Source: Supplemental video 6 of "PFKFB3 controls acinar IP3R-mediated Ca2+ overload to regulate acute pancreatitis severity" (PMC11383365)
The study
The authors use mouse models of acute pancreatitis, including an alcohol-related one, and pancreatic cell lines to ask what the glycolysis regulator PFKFB3 does in the disease. They use knockout mice and a PFKFB3 kinase inhibitor, KAN0438757.

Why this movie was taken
It is one of six two-photon movies of calcium in the pancreas of living mice. The calcium dye Fluo-4 (green, brighter when free calcium rises) was infused backwards through the main pancreatic duct before imaging. The tissue was stimulated by local injection, over 20 s, of palmitoleic acid (POA) or its ethyl ester (POAEE). The series compares control mice (DMSO), inhibitor-treated mice and pancreas-specific Pfkfb3 knockout (cKO) mice. The caption does not give the condition; from the file order this is probably a cKO mouse given POAEE, but that is unsure. Single panel, one green channel, 40 frames. Images were acquired at 2 frames per second; the movie's playback timing is not stated. No clock or scale bar is visible in the frames supplied.

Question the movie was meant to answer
Does the Fluo-4 signal in the pancreas change over time after the stimulus, and if so where and by how much?

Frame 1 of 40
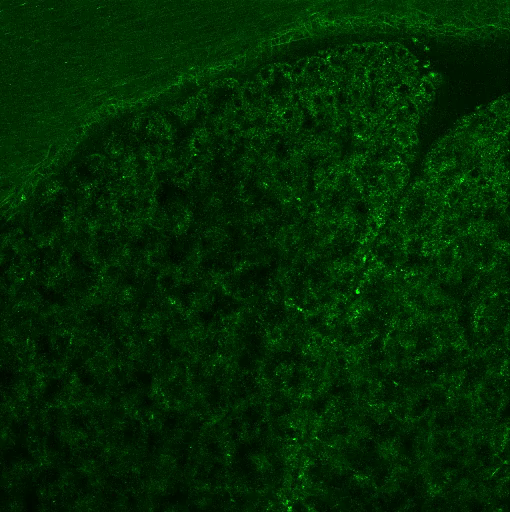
These are lobules of exocrine pancreas in a living mouse, packed with acinar cells that make, store and secrete digestive enzymes into the ducts. A dark cleft divides two lobules, and a fibrous sheet, probably connective tissue, borders the larger one. Small dark rounds ringed by dye near the lobule edge are probably nuclei or other dye-poor parts of single cells.

In healthy acinar cells, acetylcholine or cholecystokinin makes the endoplasmic reticulum release calcium in brief pulses, often confined to the apical pole, which trigger granule exocytosis. Pumps in the ER and plasma membrane then use ATP to restore low calcium. In other work, POA and POAEE empty the stores and POA impairs mitochondrial ATP production, so calcium stays high, trypsinogen activates early and cells die. The experiment asks whether PFKFB3, which promotes glycolysis, affects that overload; this animal is probably a knockout given POAEE, but that is unconfirmed.

For now Fluo-4 is dim and grainy across both lobules, with no lobule-wide rise or wave front, consistent with low resting calcium. Slightly stronger signal near the cleft and scattered bright specks could reflect uneven dye loading after ductal infusion, or a few damaged cells, as easily as higher calcium. One frame cannot separate these, nor show whether the stimulus has arrived.

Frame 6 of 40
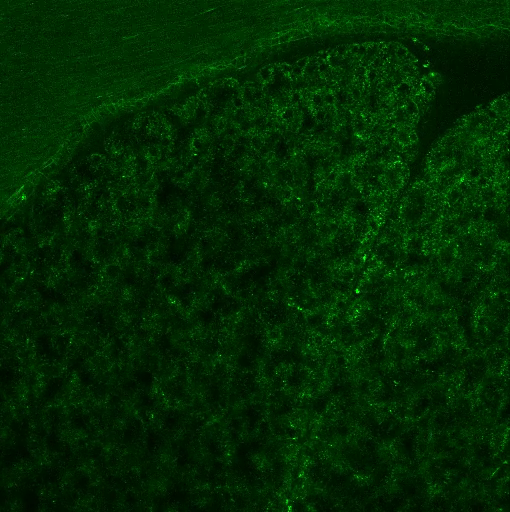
The acinar cells hold their calcium steady over this interval. Fluo-4 stays low and grainy in both lobules, with no lasting rise, spreading wave or repeated apical pulse that stands out from frame-to-frame flicker. Either the fatty-acid stimulus has not reached these cells, or their pumps and stores are still coping with it; the frames cannot say which. If every acquired image was kept, this covers only about 2.5 s, too short to rule out a slow response.

The bright specks along the cleft and within the lobules stay in place at much the same strength. That argues against brief calcium pulses and fits trapped dye or a few damaged cells, though calcium that was already high and stayed high would look the same.

The main change is in the fibrous sheet, where fibres shift in and out of view while the neighbouring acini barely move. This is probably slight tissue movement, perhaps from breathing, rather than calcium signalling.

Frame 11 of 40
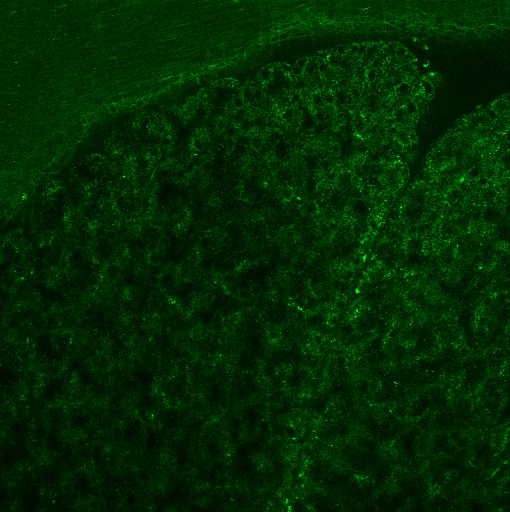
The acinar cells still show no clear calcium response: Fluo-4 stays low and grainy through most of both lobules. The outer acini at the lobule tip are the only hint of change, averaging about 2% brighter above background in the last two frames, just beyond the frame-to-frame scatter, while deep acini do not change. That is far too small to call a wave, but it lies in the exposed tissue that a stimulus applied at the surface would reach first.

The dark rounds near the lobule edge stay clearly darker than the cytoplasm. If they are nuclei containing dye, a large global rise should brighten them, because calcium passes readily through nuclear pores. The acini also keep their outlines, without visible swelling or blebbing.

If every image was kept, about 5 s have now passed, so a sustained overload could still develop and nothing here can be credited to loss of PFKFB3. The acini hold position, but part of the sheet's border facing them draws back slightly, by less than half the spacing between nuclei. Slight tissue motion or a focus change could explain that.

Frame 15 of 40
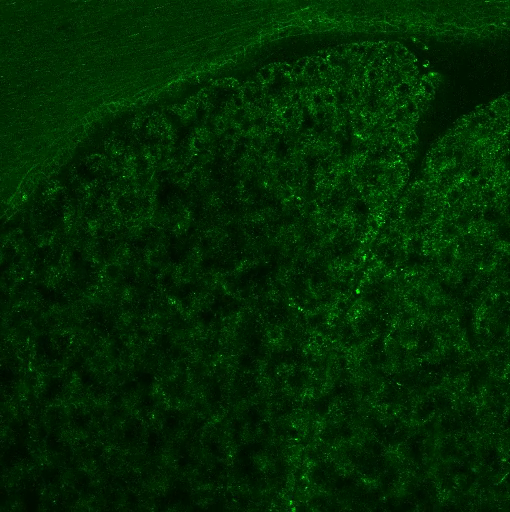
The acinar cells near the exposed lobule tip may be starting a small, slow calcium rise. Fluo-4 there is now about 3-4% above its starting level after background, with the neighbouring lobule and the acini beside the cleft at about 2% and the deep acini unchanged. The step is too small to see by eye and has no moving front. It is graded from the exposed edge inward, which fits a stimulus beginning to reach the outer cells, but slow dye entry or a slight depth drift could give the same change.

In the current frame the deepest acini begin to shift sideways, by about a fifth of the spacing between nuclei, while the lobule tip has not yet moved. The fibres of the sheet and the dark, probably nuclear rounds also look crisper, so the tissue is probably shifting slightly through the focal plane as well.

If every image was kept, about 7 s have passed, less than the 20 s injection itself. If recording began with the injection, the fatty-acid stimulus may still be arriving, so the weakness of the response cannot yet be read as protection from overload.

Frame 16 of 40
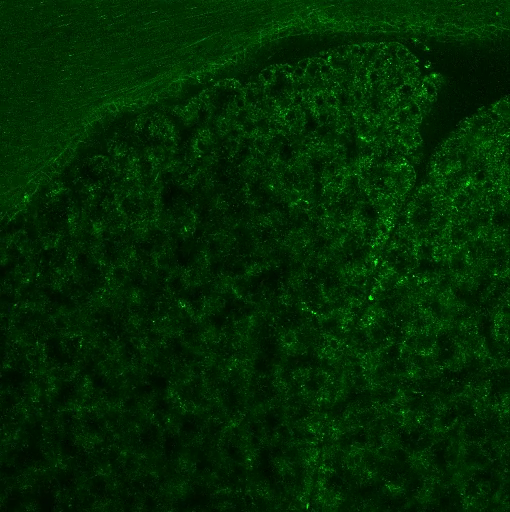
The pancreas slides sideways in this interval, and its acinar cells show no abrupt calcium response. Displacement grows smoothly with depth: acini at the outer edge have moved only a small fraction of the spacing between nuclei, those beside the cleft about half a spacing or more, and the deepest about one and a half. The image is built line by line and the deepest acini were also the first to shift at the end of the previous frame, so most of this gradient is probably timing, with later-scanned tissue caught further along the same slide. It is weak evidence that the lobule is stretching. Gut movement or breathing is the likely cause; injection pressure is possible, but nothing here shows fluid arriving.

The bright specks travel with the tissue, keeping their spacing and roughly their strength, as dye deposits or damaged cells would. The small excess of Fluo-4 at the lobule tip, about 4% above the start, continues without a jump, and the dark, probably nuclear rounds stay dark.

The acini no longer hold position, so any later Fluo-4 rise must be judged by following the same cells rather than fixed places.

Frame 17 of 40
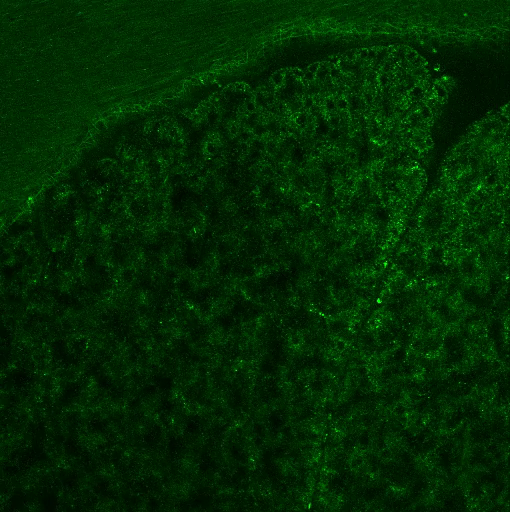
The pancreas is still sliding, and its acinar cells show no abrupt calcium response. Both lobules go the same way and the cleft between them keeps its shape, so they travel as one unit. The outer acini cover most of a cell's spacing in this interval and nearly catch up with the deepest tissue, which has almost stopped. Scan timing explains part of this, but the outer tissue also seems to lag a little. The fibrous sheet shifts inward with the lobule but moves much less along its own length, so the lobule slips beneath it across the dark gap. Breathing or gut movement remains the likely cause.

When the same cells are followed, Fluo-4 near the lobule tip and cleft is about 5-6% above its starting level after background. The deep tissue also steps up as it moves, so part of this gain is probably a new focal plane rather than calcium. The bright specks travel with their neighbours and the probable nuclei stay dark. Some cell outlines and a thin beaded line deep in the tissue, perhaps a septum or small duct, look sharper, fitting a focus change. If every image was kept, about 8 s have passed, so a later overload remains possible.

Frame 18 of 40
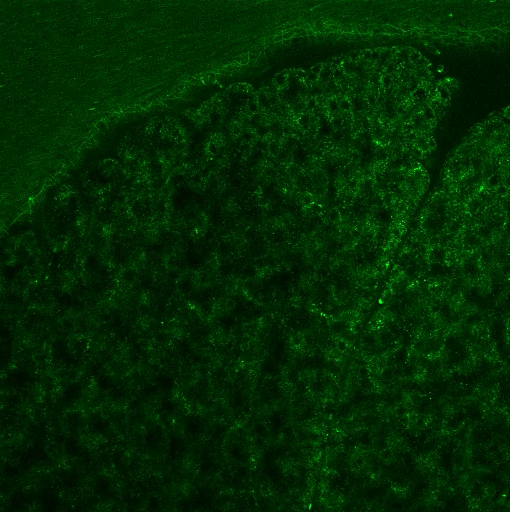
The pancreas is settling after its movement, and its acinar cells show no abrupt calcium response. Both lobules drift on in the same direction, but now by only a fraction of a cell's width. The outer acini travel slightly farther than the deep ones, while the fibrous sheet hardly moves. This slowing fits the end of a breathing or gut movement better than steady swelling, although the tissue has not yet returned to its earlier position.

Followed cell by cell, Fluo-4 is about 6% above its starting level at the lobule tip and about 8% beside the cleft after background, and the probable nuclei stay dark. The tip had begun to brighten before the slide, but the extra gain beside the cleft came with the movement and could be a new plane of focus. The lobule margins beside the cleft look crisper and the beaded line deep in the tissue fainter, so the focal plane has probably shifted slightly again. A small body in the gap at the lobule tip shows as a dye-lined ring, perhaps a loose cell or vesicle. It moves with the lobule, so it is probably attached and not a bleb forming now.

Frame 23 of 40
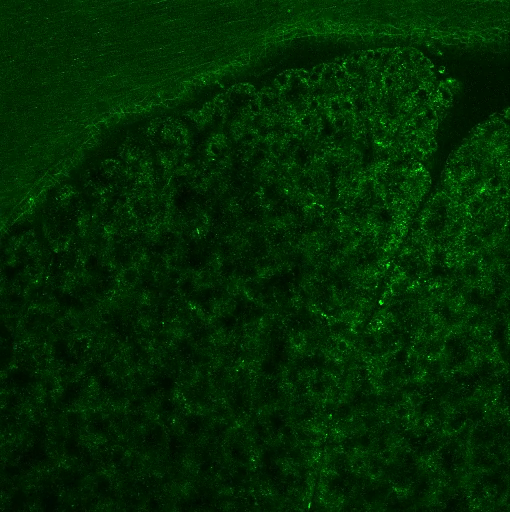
The pancreas has come nearly to rest, and the acinar cells at the lobule tip and beside the cleft are slowly gaining Fluo-4. Followed cell by cell and after background, the tip goes from about 6% to 8% above its starting level and the cleft side from about 8% to 11%, while deep acini do not rise further. Because the tissue is now almost still, this gain is harder to blame on the slide and fits a small calcium rise in the more exposed cells, though slow depth drift is not excluded. One bright spot in an acinus facing the cleft also strengthens and enlarges slightly. The probable nuclei stay dark and no wave front appears.

The outer acini and the dye-lined body at the lobule tip creep only slightly farther in the same direction, while the deepest tissue hardly moves. Because the lobules have not slid back over about 2.5 s, if every image was kept, a single breath is now a less likely cause than gut movement, slow tissue relaxation or pressure from the injection.

Fibres in the sheet sharpen and fade from frame to frame, fitting small focus shifts. At about 11 s, delayed overload remains possible, and stimulus arrival and dye responsiveness are still unproven.

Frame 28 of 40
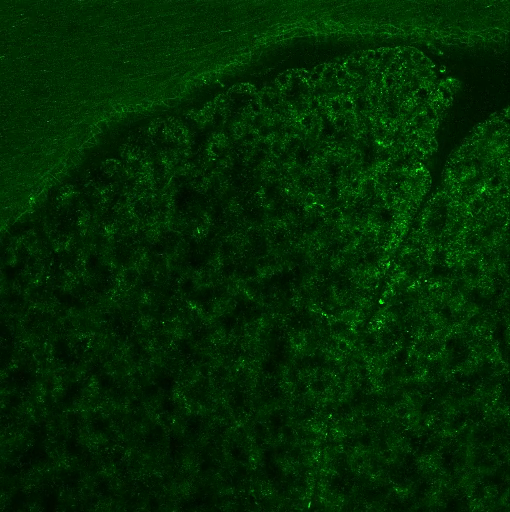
The acinar cells at the lobule tip and beside the cleft keep gaining Fluo-4 slowly while the tissue rests. After background, the tip moves from about 8% to 11% above its starting level, the cleft side from about 11% to 13% and the neighbouring lobule from about 5% to 7%. Deep acini and the fibrous sheet stay flat, which argues against a change in laser power or overall dye loading. The rise is diffuse, without a front or separate pulses, and the bright spot in the acinus facing the cleft goes on strengthening. A slight calcium rise in the exposed acini is the simplest reading, with local dye entry or depth drift as alternatives.

The tissue has now held its new position for about 5 s, if every image was kept, which weakens breathing further. The dark gap under the sheet widens slightly because the sheet's border draws back while the lobule stays put. Accumulating fluid could do this, but so could a sloping sheet moving through focus.

At about 13.5 s, a sustained, tissue-wide overload has not appeared. Without proof of when the stimulus arrived, the small size of this response is not yet evidence of protection by PFKFB3 loss.

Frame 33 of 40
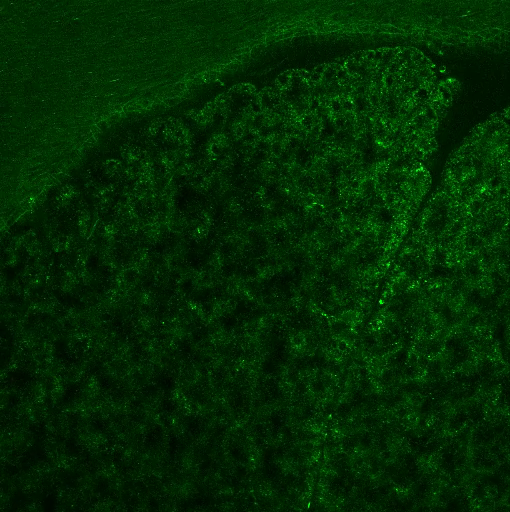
The acinar cells at the lobule tip and beside the cleft continue their slow Fluo-4 gain, to about 13-14% above the start after background, and the neighbouring lobule reaches about 8%. Deep acini do not follow. The bright spot in the acinus facing the cleft keeps strengthening and enlarging, as a small site of local calcium overload or dye accumulation would. No spreading front or clear apical pulse appears, and the outer acini keep their rounded shapes without visible blebs.

The lobules stay in their displaced position, so lateral movement has essentially stopped, but the tissue probably still drifts slightly in depth. Beside the fibrous sheet, a dark curved border shows between neighbouring acini, and in the current frame a thin bright strand lies along it. The strand is probably a fibre or small vessel in the septum coming into focus. It is a narrow line outside the cell bodies, and the adjoining acini do not brighten throughout, so it is unlikely to be a calcium signal.

If every image was kept, about 16 s have passed. The response is still slight, but without proof of stimulus timing or dye responsiveness that cannot be credited to PFKFB3 loss.

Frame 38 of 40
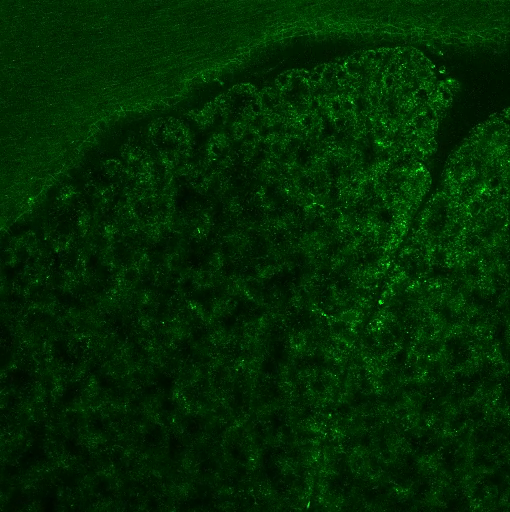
The acinar cells at the lobule tip and beside the cleft gain a little more Fluo-4, to about 17% above the start after background, and the neighbouring lobule reaches about 10%. Deep acini stay level, so the contrast between exposed and deep tissue grows. That growth cannot come from a fixed difference in dye loading. A slow calcium rise graded inward from the exposed edge fits best, with continuing dye entry or depth drift still possible. The bright spot in the acinus facing the cleft keeps growing, while the probable nuclei stay much darker than the cytoplasm and no pulses or front stand out.

The thin strand beside the fibrous sheet disappears by the next frame, and the dark border beside it becomes less distinct. A brief signal in a thin cell process could vanish as fast, but fibres in the sheet also sharpen and fade over the same interval, so the tissue probably rocks slightly in depth. Net drift is possible too, because the sheet's border goes on drawing back from the lobule.

If every image was kept, about 18.5 s have passed. If recording began with the 20 s injection, nearly all of it falls during delivery, so this weak response says little about later overload or PFKFB3 loss.

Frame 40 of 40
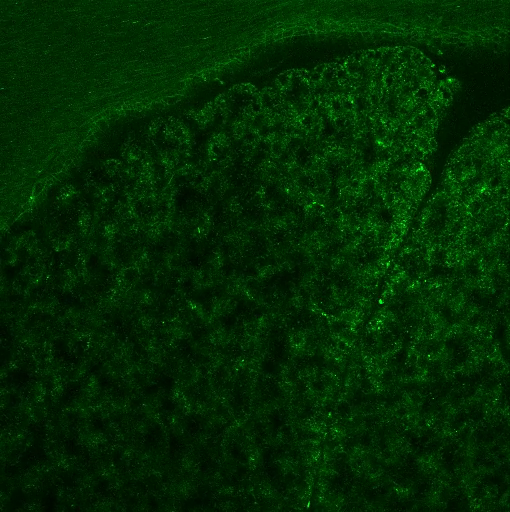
The acinar cells end the movie with a small, graded rise in Fluo-4 and no visible overload. Over the last frames the lobule tip and cleft side hold at about 16-17% above their start after background and the neighbouring lobule at about 10-11%, while deep acini stay level. The bright spot in the acinus facing the cleft is still enlarging. The probable nuclei remain darker than the cytoplasm, and the lobules hold their displaced position.

Fibres at the sheet's edge sharpen in the last frame. A thin strand among the acini below the sheet persists at much the same contrast as before; it lies several cells from the strand that flashed beside the dark border, so it is a different structure, probably a septal fibre or small vessel.

If every image was kept, the movie spans about 19.5 s: the tissue shifts and the exposed acini brighten slowly, but no large rise or spreading wave appears. A blunted response would fit protection by PFKFB3 loss if this is a stimulated knockout, but weak or late stimulus arrival, or poor dye loading, fits too. Part of the gain may also be focus or dye entry rather than calcium. Matched controls and a longer recording would be needed to decide.

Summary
Acinar cells make digestive enzymes and normally release them in response to brief, local calcium pulses, then restore low calcium with ATP-driven pumps. In other work, POAEE releases stored calcium and causes sustained elevation, protease activation and necrosis (PMC9809903), and POA depletes ATP and inhibits the plasma membrane calcium pump (PMC4156068). PFKFB3 promotes glycolysis, so its loss could alter this balance.

Here, two lobules look low and grainy in Fluo-4 throughout (0 to about 19.5 s, if every image was kept), with no wave, clear pulsing or blebbing. Following the same cells shows a slow rise at the lobule tip and beside the cleft, and a smaller one in the neighbouring lobule, while deep acini show no continuing rise. At about 7–8.5 s (frames 15–18) both lobules also slide past the fibrous sheet by roughly 1.3–1.8 times the spacing between nuclei, more than a cell's width at most depths. They then creep slightly and stay displaced. Flickers of fibres and acinar borders probably reflect small focus shifts.

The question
Answered in part. Fluo-4 rises slightly and locally: after background, by about 17% at the lobule tip and beside the cleft and about 11% in the neighbouring lobule by frame 40. Deep acini step up by about 6% during the slide, probably from focus, and then stay level; part of the gain beside the cleft has the same origin. The tip's rise began before the slide, at about frames 10–15. One spot in an acinus facing the cleft brightens and nearly doubles in area between frames 18 and 40.

This is small beside the companion movies. In four of five, compact bodies, many along the exposed lobule edges, brighten to saturation and enlarge within the same 40 frames, so their brightly lit area grows at least 16-fold; the fifth has no such expansion. Overload can therefore show within a recording of this length. The movie cannot say why the response is weak here. Loss of PFKFB3 could protect, but genotype and stimulus are unconfirmed for each movie, injection timing is unknown, and dye responsiveness is untested.

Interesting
1. The slow rise is graded from the exposed tip and cleft inward. The brightening is measured, but its cause is not: calcium entering or leaving stores, continuing dye entry or depth drift could each contribute. A ratiometric or lifetime calcium sensor with repeated z-stacks would separate these, and a final ionomycin pulse would test the dye.

2. The lobules slide and do not return. During frames 15 and 16 the deeper tissue appears to lead, mostly because the image is built line by line, though the outer tissue also lags a little. Afterwards the gap under the sheet widens slightly as the sheet's border draws back. Injected fluid, gut movement, relaxation or a focus change could explain this. Co-injecting a fluorescent dextran, with a sham control, would show whether fluid arrives.

3. The growing bright spot beside the cleft resembles, at a much smaller scale, the bodies that saturate in the companion movies. It may be a cell or apical region starting to overload, or dye collecting in a damaged cell. Propidium iodide and longer recording would decide.

